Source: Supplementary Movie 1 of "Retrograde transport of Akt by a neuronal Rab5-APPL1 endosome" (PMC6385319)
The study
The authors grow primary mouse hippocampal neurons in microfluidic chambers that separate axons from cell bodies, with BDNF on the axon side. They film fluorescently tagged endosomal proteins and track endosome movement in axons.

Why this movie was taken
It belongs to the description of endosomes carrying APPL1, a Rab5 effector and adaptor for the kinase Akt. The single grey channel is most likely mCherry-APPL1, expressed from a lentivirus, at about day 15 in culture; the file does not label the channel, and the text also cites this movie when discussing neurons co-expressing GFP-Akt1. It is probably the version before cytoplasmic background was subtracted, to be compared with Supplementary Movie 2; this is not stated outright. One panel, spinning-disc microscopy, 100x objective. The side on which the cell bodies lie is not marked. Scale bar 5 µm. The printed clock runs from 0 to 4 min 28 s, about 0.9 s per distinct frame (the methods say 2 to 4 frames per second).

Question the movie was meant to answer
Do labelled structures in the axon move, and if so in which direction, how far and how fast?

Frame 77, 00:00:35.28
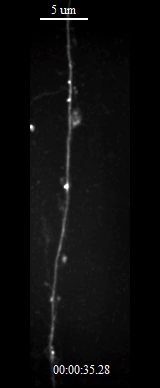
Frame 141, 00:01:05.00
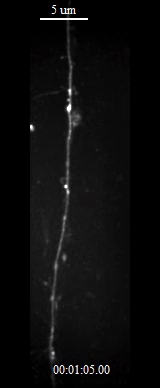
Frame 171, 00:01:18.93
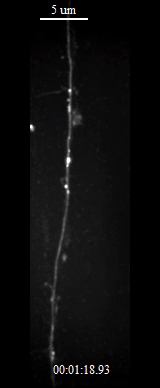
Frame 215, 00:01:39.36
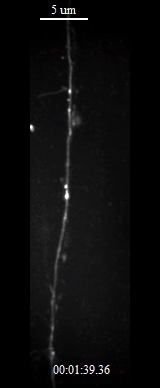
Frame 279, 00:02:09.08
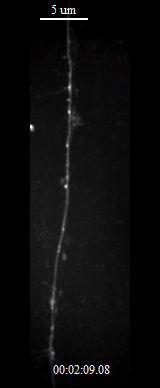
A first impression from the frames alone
Successive endosomes stop at the same spot on the axon, and the last one stays. Seen: a small carrier pauses here at about 21-25 s. A small stationary punctum is here when the large carrier halts at about 80-85 s. Endosomes returning against the drift gather near here from about 138 s, and from about 153 s one punctum holds here to the end. The stop therefore seems to belong to the place, not to one cargo or one direction. Inference: a local tether (actin patch, ER or mitochondrial contact), a microtubule end or gap, or a narrowing captures different endosomes. Microtubule ends are a known pausing cue in worm axons. The notes describe these stops separately and never link them as one reused address.

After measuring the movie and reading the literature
Endosomes stop at one axon spot, perhaps by chance
On one axon, 3 of 10 moving endosomes clearly stopped at the same spot and a fourth slowed there, but the rest ran past, random stopping gives a spot like this fairly often, and a bright spot around the big carrier's visit is a trace left by image processing.

The claim that one place on the axon captures passing endosomes does not pass the test it needs. When the observed pauses are scattered at random along each path, some site visited by four carriers within 2 px turns up in 35% of shuffles, and within 1 px in 12%. The sample is small, so a weak pause site cannot be excluded either.

The stops themselves are largely real. Of ten carriers arriving at the site, three clearly stop: a small one for about 4 s, the large bright one for about 4.5 s, and a late one that stays to the end. A fourth, going the other way, creeps slowly through. Six do not dwell there. The positions agree within about a pixel, 0.07 µm, and drift is under half a pixel. One endosome that never left cannot explain this, though the late arrival may be the creeping carrier turned back, because the two tracks meet just beforehand.

Two parts of the first reader's account fail. First, the stops do not belong to both directions: the three clear ones all travel down the image, and none of four arrivals from below stops cleanly. Second, the stationary punctum seen around the large carrier's visit brightens for some 15-20 frames before the carrier gets there and fades as slowly after it goes. The same happens at its other short halts, and before the stop of another bright endosome. An endosome cannot mark its stopping place in advance. The paper describes de-noising that uses slow change over time and cites this movie; that this causes the ghost is my inference.

Some measurements favour a real site. It has the highest stopping fraction on the mapped stretch, 0.40 against a median of 0.14. Coincident pauses within 1 px exceed chance (p = 0.036), but not at wider tolerances or without the creeping carrier. Tested alone the site looks stronger (p = 0.005-0.03), but it was chosen because it stood out. A weak standing spot is there from early on, so a faint resident or swelling is possible. No cytoskeletal or organelle marker was imaged, so the mechanism is untested.

Other movies do not settle it: one is this recording again, one gives a loose coincidence, one has too little traffic. The paper does not discuss shared stops in the passages read, though Fig. 3B shows tracks halting near one column; Supp. Fig. 1 was not available. Reused pause sites are known for worm vesicle precursors. I judge chance overlap of ordinary pausing likeliest (0.55), a local pause site possible (0.3).

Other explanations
1) Local pause site (microtubule end, narrowing, actin patch or organelle contact): about 0.3 for any mechanism. For: highest stopping fraction on the mapped stretch, 0.40 against a median 0.14; partial stopping resembles worm microtubule ends, where about 27% pause. Against: not above chance once choice of site is allowed for; no clean stop among 4 arrivals from below; no marker.
2) A faint structure already there (weak stationary endosome or small swelling) that others meet: about 0.1. For: 1.2-1.4x standing spot from f8 on. Against: stops in general do not sit on standing spots (p = 0.15 for all, 0.85 without the two brightest sites). PMC7873188 left out sites with stalled vesicles because the two cannot be told apart.
3) One endosome that never left: below 0.05. A, L and H are seen to arrive and leave. But H and I meet near y 149 at f306-312 and one clear track descends, so the last arrival may be H turning back; the clear stops would then be 3 visits by 3 carriers, one of which had already crept through.
4) Artefact throughout: below 0.02. True only of the spot around the large carrier's visit.

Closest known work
PMC7873188 (opened): GFP::RAB-3 vesicles in C. elegans motor axons pause repeatedly at the same kymograph positions, read as microtubule ends; both directions pause, about 73% pass by. Same: several cargoes halting at one position while others pass. Different: worm synaptic vesicle precursors; sites there needed at least 10 passing and 5 pausing vesicles, which this site (4 of 10, 3 clear) fails; here only one direction stops cleanly. What would be left as new is only the cargo and cell type. PMC9008462 (opened in part): BDNF quantum dots run and pause in DRG axons; it cites Chowdary 2012 as attributing NGF endosome pauses to local axonal structures; no site-reuse test in the passages read. Abstracts only: PMC10645962 (blocked roads and jams, not axonal), PMC11544082 (signalling endosomes accumulate at the node of Ranvier), PMC6669925 (actin patches position dendritic lysosomes), PMC6823667 (crowding, review).

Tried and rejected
Repeated frames or drift as the cause. One endosome that never left. The punctum around the large carrier's visit as a resident endosome (same ghost at other halts). Stops at either direction: dropped after counting, 0 clean stops of 4 arrivals from below. General match of stops with standing spots. First shuffle mixed continuous and integer positions and flattered the 1 px result (best site p 0.034); redone with integers (0.12). First kymographs of movies 1 and 3 failed because contrast is inverted; redone along traced axons. Not possible here: marker tests, or a larger sample of the same axon.

